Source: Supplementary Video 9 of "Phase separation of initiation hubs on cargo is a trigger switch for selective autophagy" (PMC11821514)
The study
The authors ask how selective autophagy is initiated at cargo surfaces in budding yeast and human cells, and how the strength of receptor-cargo binding affects this. Atg11 is a scaffold protein recruited to cargo by autophagy receptors. Ape1 is a yeast cargo protein that assembles into a complex. Vac8 is a vacuolar membrane protein.

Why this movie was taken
It is one of twelve live-cell examples accompanying the imaging of Atg11 on the Ape1 complex. Living budding yeast express GFP-Atg11 (green), BFP-Ape1 and extra untagged, copper-induced Ape1 that enlarges the cargo (mid-log phase, 50 µM CuSO4, room temperature). The frames are a single two-colour panel, green and magenta, with no labels, clock or scale bar. Magenta is probably Vac8-mCherry, marking the vacuole, but the shared caption does not say, and it could be Ape1; if it is Vac8, the Ape1 cargo itself is not displayed. The methods give 20 s between frames for kymograph time-lapses; whether this applies here, and the playback speed, are not stated. Many file frames are repeats (about 36 distinct).

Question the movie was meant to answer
How is the GFP-Atg11 signal arranged at the cargo, and does its arrangement change or stay the same over time?

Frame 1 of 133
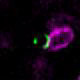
In this budding yeast cell, the scaffold Atg11 appears to be gathered unevenly on an enlarged Ape1 cargo held against the vacuole. From other work, Ape1 assembles into a condensate-like complex coated by the receptor Atg19. Atg19 binds Atg11, which clusters and activates Atg1 kinase and helps build the phagophore that delivers the cargo to the vacuole, while Vac8 tethers the initiation machinery to the vacuolar membrane. Extra copper-induced Ape1 makes the cargo large enough to resolve how Atg11 spreads over its surface. The experiment asks whether receptor-bound Atg11 stays fixed there or can move and concentrate into initiation sites.

At the start, GFP-Atg11 forms a crescent along the edge of a ring that is probably the Vac8-marked vacuole, though the marker is unconfirmed. The crescent curves away from the vacuole around an unlabelled space, as expected if Atg11 lines the vacuole-facing side of a round Ape1 complex that is not displayed. Its overlap with the ring fits close contact, within the limits of resolution. A separate Atg11 punctum lies across that space, perhaps a second cluster on the cargo's far side, or Atg11 on another structure. Atg11 is thus already polarised; one frame cannot show whether this arrangement is stable.

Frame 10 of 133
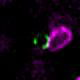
Atg11 keeps its polarised arrangement on the cargo: the crescent still lines the vacuole-facing side, and the second cluster stays in the same place across the gap. During the interval, faint Atg11 also traces the rim between them, outlining a nearly complete circle. This favours the earlier idea that the far punctum sits on the same round Ape1 complex rather than on a separate structure. The cargo surface therefore probably carries a thin layer of Atg11, with dense patches at two opposite sides. The rim is near background and varies between images, so its fading need not mean that Atg11 was lost.

The presumed vacuole changes outline slightly while the crescent stays against its edge, consistent with Atg11 being held at a lasting cargo–vacuole contact, perhaps through Vac8. Only about two new time points have passed, and a steady pattern does not show whether individual Atg11 molecules are fixed or exchanging.

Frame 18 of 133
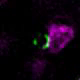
The presumed vacuole reshapes while Atg11 holds its two-sided arrangement on the cargo, so the Atg11 pattern does not simply follow changes in the vacuole's outline. Over two new time points the vacuole goes from a smooth oval ring to a broader, more angular outline, with signal spread over its interior. Its membrane is probably flexing or tilting so that more of it is seen face-on, though a shift in focus could look similar; the Atg11 crescent stays sharp. This changeable shape, with Atg11 curving away from it, fits a vacuole better than a round Ape1 complex, supporting the Vac8 reading without proving it.

The crescent still overlaps the vacuole edge and keeps its total signal, so the contact persists through this reshaping, as expected if Atg11 or its partners are tethered there. The far cluster stays in place but loses about a quarter of its signal. Uniform bleaching would have dimmed both patches, so either some Atg11 left the far patch or that side of the cargo moved slightly out of focus. Neither patch visibly merges with the other or travels around the rim, although Atg11 molecules could still be exchanging within each.

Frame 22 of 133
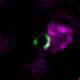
Atg11 keeps the same two-sided arrangement on the cargo over this single new time point. The dense crescent still lines the vacuole contact and the far cluster stays opposite it. Faint Atg11 again extends from the far cluster along the rim, supporting the idea that both patches belong to one round Ape1 complex, and that the rim's earlier dimming was fluctuation near background rather than lasting loss. The crescent's tips shift slightly, too little to show Atg11 spreading or retracting.

The presumed vacuole's outline changes modestly again, without displacing the contact. The marker signal remains strong where it overlaps the crescent, although the adjacent vacuole interior is dim. If this is Vac8, it may be concentrated at the contact, consistent with its known tethering role, but an edge-on membrane or signal bleed-through could look the same. The stable contact suggests that Atg11's polarity is maintained locally, though not that its molecules are immobile.

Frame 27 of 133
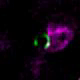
Atg11 stays polarised on the cargo, with the crescent at the vacuole contact and the far cluster opposite, but the whole pattern turns slightly at this single new time point. The crescent slides by roughly 10° around the cargo: one tip shortens, while from the other faint Atg11 reaches farther along the rim toward the far cluster. The far cluster shifts in the same rotational sense by a similar angle, so a small turn of the cargo with its coat is a simpler explanation than Atg11 flowing along the surface. The end of the crescent away from the rim signal is still the densest part, but hardly more so than before, and the middle is only slightly dimmer. Atg11 is therefore not coalescing into a focus.

The presumed vacuole again looks rounder, with a darker interior, so its earlier angular, filled-in look was temporary. Its marker is brightest in a compact spot overlapping the crescent's dense end. If it is Vac8, the two may be co-enriched there, although bleed-through remains possible. The contact again survives the vacuole's change in outline.

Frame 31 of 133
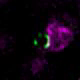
Atg11 holds its slightly turned, two-sided arrangement at this one new time point. The end of the contact away from the rim signal remains about one and a half times as dense as the middle, and only the rim-side half of the crescent brightens a little. The coat is thus fairly continuous but graded along the contact, with no build-up at the dense end. Atg11 may still be exchanging with the cytosol at constant density, which the movie cannot show.

The far Atg11 cluster holds its place. The faint Atg11 along the rim between the two patches now appears as a small separate spot with a gap beside the crescent, too close to background to call a new cluster.

The presumed vacuole is angular and filled-in again. Its marker overlaps Atg11 along most of the crescent, though it is still brightest at the dense end. If it is Vac8, this suggests that the two share the whole contact rather than one hotspot, though bleed-through would also follow Atg11.

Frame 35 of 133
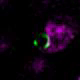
Atg11 keeps both dense patches on the cargo at this one new time point, while the weak Atg11 on the rim between them changes again. The small separate spot beside the crescent is gone, and faint Atg11 now runs from that end of the crescent partway along the rim. Rim Atg11 may be shifting along the surface or exchanging with the cytosol, but this signal has come and gone before, so the spot need not have joined the crescent. It is better read as part of a thin, fluctuating layer.

The middle and rim-side half of the crescent dim by about a quarter, while the opposite end keeps most of its Atg11 and is clearly the densest part. The far cluster is compact and brighter than before, so bleaching alone does not explain the weaker contact; local loss of Atg11 or a slight tilt out of focus could. The presumed vacuole stays filled-in with only small changes in outline, and its marker still overlaps most of the crescent, so the contact holds.

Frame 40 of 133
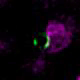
Atg11 keeps its two-sided arrangement at this one new time point, and the middle of the contact regains the density it had just lost. That dimming was therefore reversible. The crescent remains densest at the end away from the weak rim signal. At its rim-side tip, Atg11 has dimmed, leaving only a faint trace along the rim. This is the same part of the layer that has fluctuated before, so it does not show the crescent retracting. The far cluster stays compact and bright, perhaps slightly elongated along the cargo surface.

The presumed vacuole changes outline and fills in more evenly, yet the contact holds. Its marker is brightest just beyond the dimmed end of the crescent, where Atg11 is weak, so that marker signal is unlikely to be bleed-through. Along the crescent, Atg11 alone lies on the cargo side and the overlap on the vacuole side, as expected for an Atg11 coat pressed against a Vac8-bearing membrane. A small misalignment between channels could mimic this offset.

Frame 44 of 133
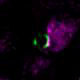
Atg11 again covers the whole vacuole contact at this one new time point. The end of the crescent that had dimmed is bright again, so that dimming was another fluctuation and not retraction. The opposite end remains among the densest parts. The far cluster holds its position, perhaps slightly dimmer, and only faint traces of Atg11 mark the rim between the patches, so neither patch is clearly feeding the other.

The layering at the contact is now clearer: Atg11 faces the cargo, while the vacuole marker forms a thin band just behind it, brighter than most of the vacuole edge. If the marker is Vac8, this supports its enrichment where the membrane meets the cargo. Simple bleed-through would not produce the offset unless the channels are misaligned, but an edge-on membrane could brighten the band. The Atg11-poor marker spot beyond the crescent persists, so Vac8 accumulation there would not by itself be enough to concentrate Atg11. The vacuole changes outline again without displacing the contact.

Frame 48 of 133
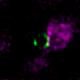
Atg11 keeps its two-sided polarity on the cargo at this one new time point, but the contact patch is uneven again. Its rim-side end has dimmed and the opposite end is densest, while the far cluster stays compact and is perhaps slightly brighter. The rim-side end has now dimmed and recovered before, so Atg11 there may be less stably held or exchanging more than at the dense end. Slight focus changes remain an alternative. Weak Atg11 on the adjacent rim is broken into faint spots, with no sign that it is travelling between patches.

The presumed vacuole becomes more compact and angular without leaving the cargo. The marker band behind Atg11 is thinner and dimmer, and parts of the vacuole away from the cargo are now comparably bright, which weakens the case for steady Vac8 enrichment at the contact. The Atg11-poor marker spot lies slightly nearer the crescent, probably carried by membrane reshaping, and still draws no obvious Atg11.

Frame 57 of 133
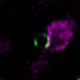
Atg11 stays polarised on the cargo over two new time points, but the contact patch loses signal while the far cluster does not. The end away from the weak rim signal first reaches a bright peak, then fades by about a third, so it was not concentrating stepwise into one initiation site. Taken over the last six or seven time points, the crescent has lost about a third of its Atg11 signal, whereas the far cluster, with the same label, is no dimmer. Uniform bleaching cannot do this; Atg11 may be leaving the contact, or the contact may be tilting out of focus. Faint rim Atg11 first joins the other end of the crescent, then separates into a weak spot, as it has before. The far cluster stays in place, slightly elongated along the cargo surface.

The presumed vacuole returns to a ring with a darker interior, as expected for a membrane marker such as Vac8. The Atg11-poor marker spot has blended into a more even vacuole edge, so it is not constantly present. The marker overlaps most of the crescent again, so the cargo–vacuole contact outlasts both the membrane's reshaping and Atg11's fluctuations.

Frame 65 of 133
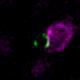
Atg11 stays polarised on the cargo over two new time points. The contact crescent persists, dimming slightly at first and then becoming densest again at the end away from the weak rim signal. At the other end, rim Atg11 brightens by about a third and then remains as a small spot linked to the crescent by a faint bridge. The opposite tip of the crescent, which once curved well under the cargo, has almost gone, so the coat now reaches farther around the rim side and less far on the other. The far cluster loses about a third of its signal and sits slightly farther round in the same rotational sense, as if the coat had turned a little more as a unit. Its dimming may be Atg11 loss or focus, and nothing shows it moving to the contact.

The presumed vacuole fills in, then partly regains its ring. Its bright, Atg11-poor marker spot returns just beyond the crescent's rim-side end and lasts through both time points. If this is Vac8, the site may be a recurrent membrane fold or another Vac8-rich contact, such as a nucleus–vacuole junction, known from other work. Either way, Atg11 still concentrates where the membrane meets cargo, not where the marker is brightest.

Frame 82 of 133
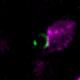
Atg11 holds its two-sided arrangement through four more time points while the vacuole reshapes considerably. At the contact, Atg11 is first densest at the end away from the rim signal, then becomes more even and somewhat dimmer, another reversal with no build-up into one site. At the other end, the small rim spot broadens into a short, faint arc joined to the crescent. This supports a continuous thin coat around the cargo, although the arc stays well short of the far cluster, which remains compact and in place.

The marker-rich spot beside the crescent spreads along the vacuole edge, sharpens again, and finally joins a band reaching across the vacuole. If the marker is Vac8, the band is probably a membrane fold or a boundary between vacuole lobes seen partly edge-on, which favours the fold explanation over a fixed Vac8-rich contact. Atg11 does not follow the band inward; it stays at the cargo surface, suggesting that cargo-bound receptors, not Vac8 density alone, set where it gathers.

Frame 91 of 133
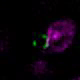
Atg11 keeps its polarity on the cargo over two new time points, but its density within the contact reverses again. The rim-side half of the crescent first brightens by about half until it nearly matches the opposite end. The middle then dims, leaving the densest Atg11 at both tips, where the coat curves away from the vacuole around the cargo. At the rim-side tip, the faint arc condenses into a compact spot. Atg11 may be shifting locally along the surface or exchanging with the cytosol. This tip has carried Atg11 at every recent time point while switching between arc and spot, so the spot is probably a change in form and not a new initiation site. The far cluster stays in place with little change, so neither patch visibly feeds the other.

Inside the presumed vacuole, the marker band gathers into a bright spot set back from the cargo, beside a dark region. If the marker is Vac8, this is probably a fold or lobe boundary shifting, as suggested before. Atg11 again does not follow it, and the contact remains marked by overlap along the crescent's middle.

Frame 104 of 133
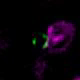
Atg11 stays polarised on the cargo over three new time points while the coat turns partly back. The far cluster brightens by about a quarter and moves roughly 15° along the cargo surface, undoing most of its earlier slow drift, and the axis joining the two patches turns back by about 10°. The cargo with its coat is therefore probably rocking as a unit, though a tilt relative to the focal plane could add to the brightening. The rim-side accumulation lengthens a little and reconnects to the crescent without dispersing. It is probably a semi-stable dense region of the coat, though nothing shows that it has become an initiation site. The crescent becomes densest at its opposite end while the stretch between thins, repeating an earlier pattern and not building towards a single focus.

Inside the presumed vacuole, the bright spot spreads into a band with a dark region on either side, then becomes more compact and slanted. If the marker is Vac8, this strengthens the idea of a boundary between two lobes or a deep fold. Atg11 remains at the cargo surface, so its pattern outlasts this internal membrane rearrangement.

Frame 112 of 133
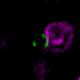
Atg11 stays polarised on the cargo over two new time points, but its dense end fades and the whole coat turns again. The end of the crescent away from the rim signal loses about two fifths of its Atg11 while the middle hardly changes, so the contact looks even because its peak has gone. By the second time point Atg11 overlaps the marker along most of the contact. The rim-side accumulation brightens and joins the crescent, then dims but persists, supporting a semi-stable dense region of the coat. The far cluster dims by about a third and shifts nearly 20° along the cargo surface, and the axis joining the two patches turns with it.

The presumed vacuole bulges toward the cargo beside the rim-side tip, where its marker sharpens into a bright streak along the edge. The contact zone thus shifts in the same sense and by a similar angle as the Atg11 coat. Cargo, coat and contact probably turn together, as expected if Atg11 is tethered to the membrane, although the cause of the turn is not visible. The internal band straightens and moves toward the vacuole's other end, as a mobile fold or lobe boundary might if the marker is Vac8, and Atg11 does not follow it.

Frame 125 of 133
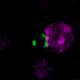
Atg11 keeps its two-sided polarity on the cargo over three new time points, and the rim-side accumulation lasts through all of them as a small spot or short arc joined to the crescent. This strengthens the reading of a semi-stable dense region in the coat. Along the contact, Atg11 first thickens at the opposite end, then evens out, and finally thins in the middle between two denser stretches where the marker overlaps it. Since such unevenness has reversed before, it probably reflects local rearrangement or exchange, or focus, and not new initiation sites. The far cluster is brighter and slightly elongated at the last time point without moving, so it shows no sign of draining into the contact.

Inside the presumed vacuole, the band gathers into a bright spot, stretches into a slanted band, then shrinks and dims away from the cargo. If the marker is Vac8, a fold or lobe boundary is still shifting or partly leaving focus. Atg11 does not follow it, again consistent with anchoring at the cargo surface.

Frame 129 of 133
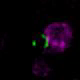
Atg11 again forms a continuous coat along the contact, so the thinning in its middle was reversible, as before. At this one new time point the crescent is densest toward the end away from the rim signal. The rim-side accumulation persists as a short arc joined to it, further supporting a semi-stable region of the coat. The far cluster is shorter but stays in place.

Marker overlap is now confined mainly to the rim-side half of the contact. At the opposite end, bright Atg11 borders a dim stretch of vacuole, which argues against bleed-through from GFP as the main source of the overlap. If the marker is Vac8, the membrane may have pulled slightly away there or left focus, while Atg11 stayed, probably held by cargo-bound receptors.

The presumed vacuole regains a darker interior, and its internal spot extends into a band toward the cargo, consistent with a shifting fold. The Atg11-poor marker spot beyond the rim-side tip fades, as it has before.

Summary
In yeast, Ape1 cargo carries the receptor Atg19 (known from other work), which recruits the scaffold Atg11. Atg11 clusters Atg1 kinase and binds Vac8 directly, placing the cargo at the vacuole (PMC8664900). Here, Atg11 is polarised on an enlarged, undisplayed Ape1 complex from the first frame. A dense crescent lines the contact with the presumed vacuole, and a compact cluster lies opposite. Faint Atg11 on the rim (frames 10 and 27) suggests one round cargo with a thin coat. The crescent is usually densest at one end, and this gradient strengthens and weakens repeatedly (strong at frames 52 and 104, weak at 112 and 129). From about frame 61 the coat reaches farther around the rim side, while its opposite tip has almost gone. The two patches and the vacuole contact also turn together by about 10–20°, partly back by frame 104, then forward again by 112. An internal marker band, probably a lobe boundary or fold, shifts without Atg11 following. There are 31 distinct time points, which would span 10 min at 20 s each, but the interval is unconfirmed. Cargo enclosure or delivery is not seen.

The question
The movie answers this partly. Atg11 is arranged unevenly: a crescent at the vacuole contact, a separate cluster on the opposite side, and weak, variable signal between them. This large-scale arrangement stays the same throughout (frames 1, 27, 48, 91 and 129). Finer detail changes: density shifts within the crescent, and the coat turns slightly and extends on the rim side. The patches do not merge, and Atg11 does not collapse into one focus. Both patches end about 40% dimmer and the vacuole marker about a quarter dimmer, mostly as bleaching would produce. However, between frames 31 and 57 the contact loses about a third while the far cluster does not, so local loss or focus also contributes. The movie cannot show whether individual molecules are fixed or exchanging. The outline of Ape1 is inferred, and the marker is unconfirmed, although in a companion movie it outlines two abutting lobes with a bright boundary, as a vacuole-membrane marker would.

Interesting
First, a dense Atg11 cluster lasts on the side away from the presumed vacuole, and it keeps a nearly constant spacing from the crescent (frames 1 and 129). The two also turn together, which supports one shared cargo. The authors' commentary reports Atg11 clusters around Ape1 that carry Atg1 and Atg9 and merge at the vacuole when autophagy is induced (PMC12674472); growing, uninduced cells may explain why these do not merge. Imaging Ape1 in three dimensions before and after induction would test this.

Second, the rim-side region lasts from about frame 61 to the end. It could be a maturing initiation site, but the matching loss at the opposite tip fits better with the coat turning along with the contact. This is tentative. Atg8, reported only at vacuole-bound clusters (PMC12674472), would help decide, with photobleaching of each patch.

Third, marker-rich membrane near the cargo and inside the vacuole does not gather Atg11 (frames 40 and 91). If the marker is Vac8, its density alone is insufficient; cargo-bound receptors may also be needed. Confidence is moderate. Confirming the marker, then comparing *vac8Δ* cells and Atg19 mutants unable to bind Atg11, would separate these roles.

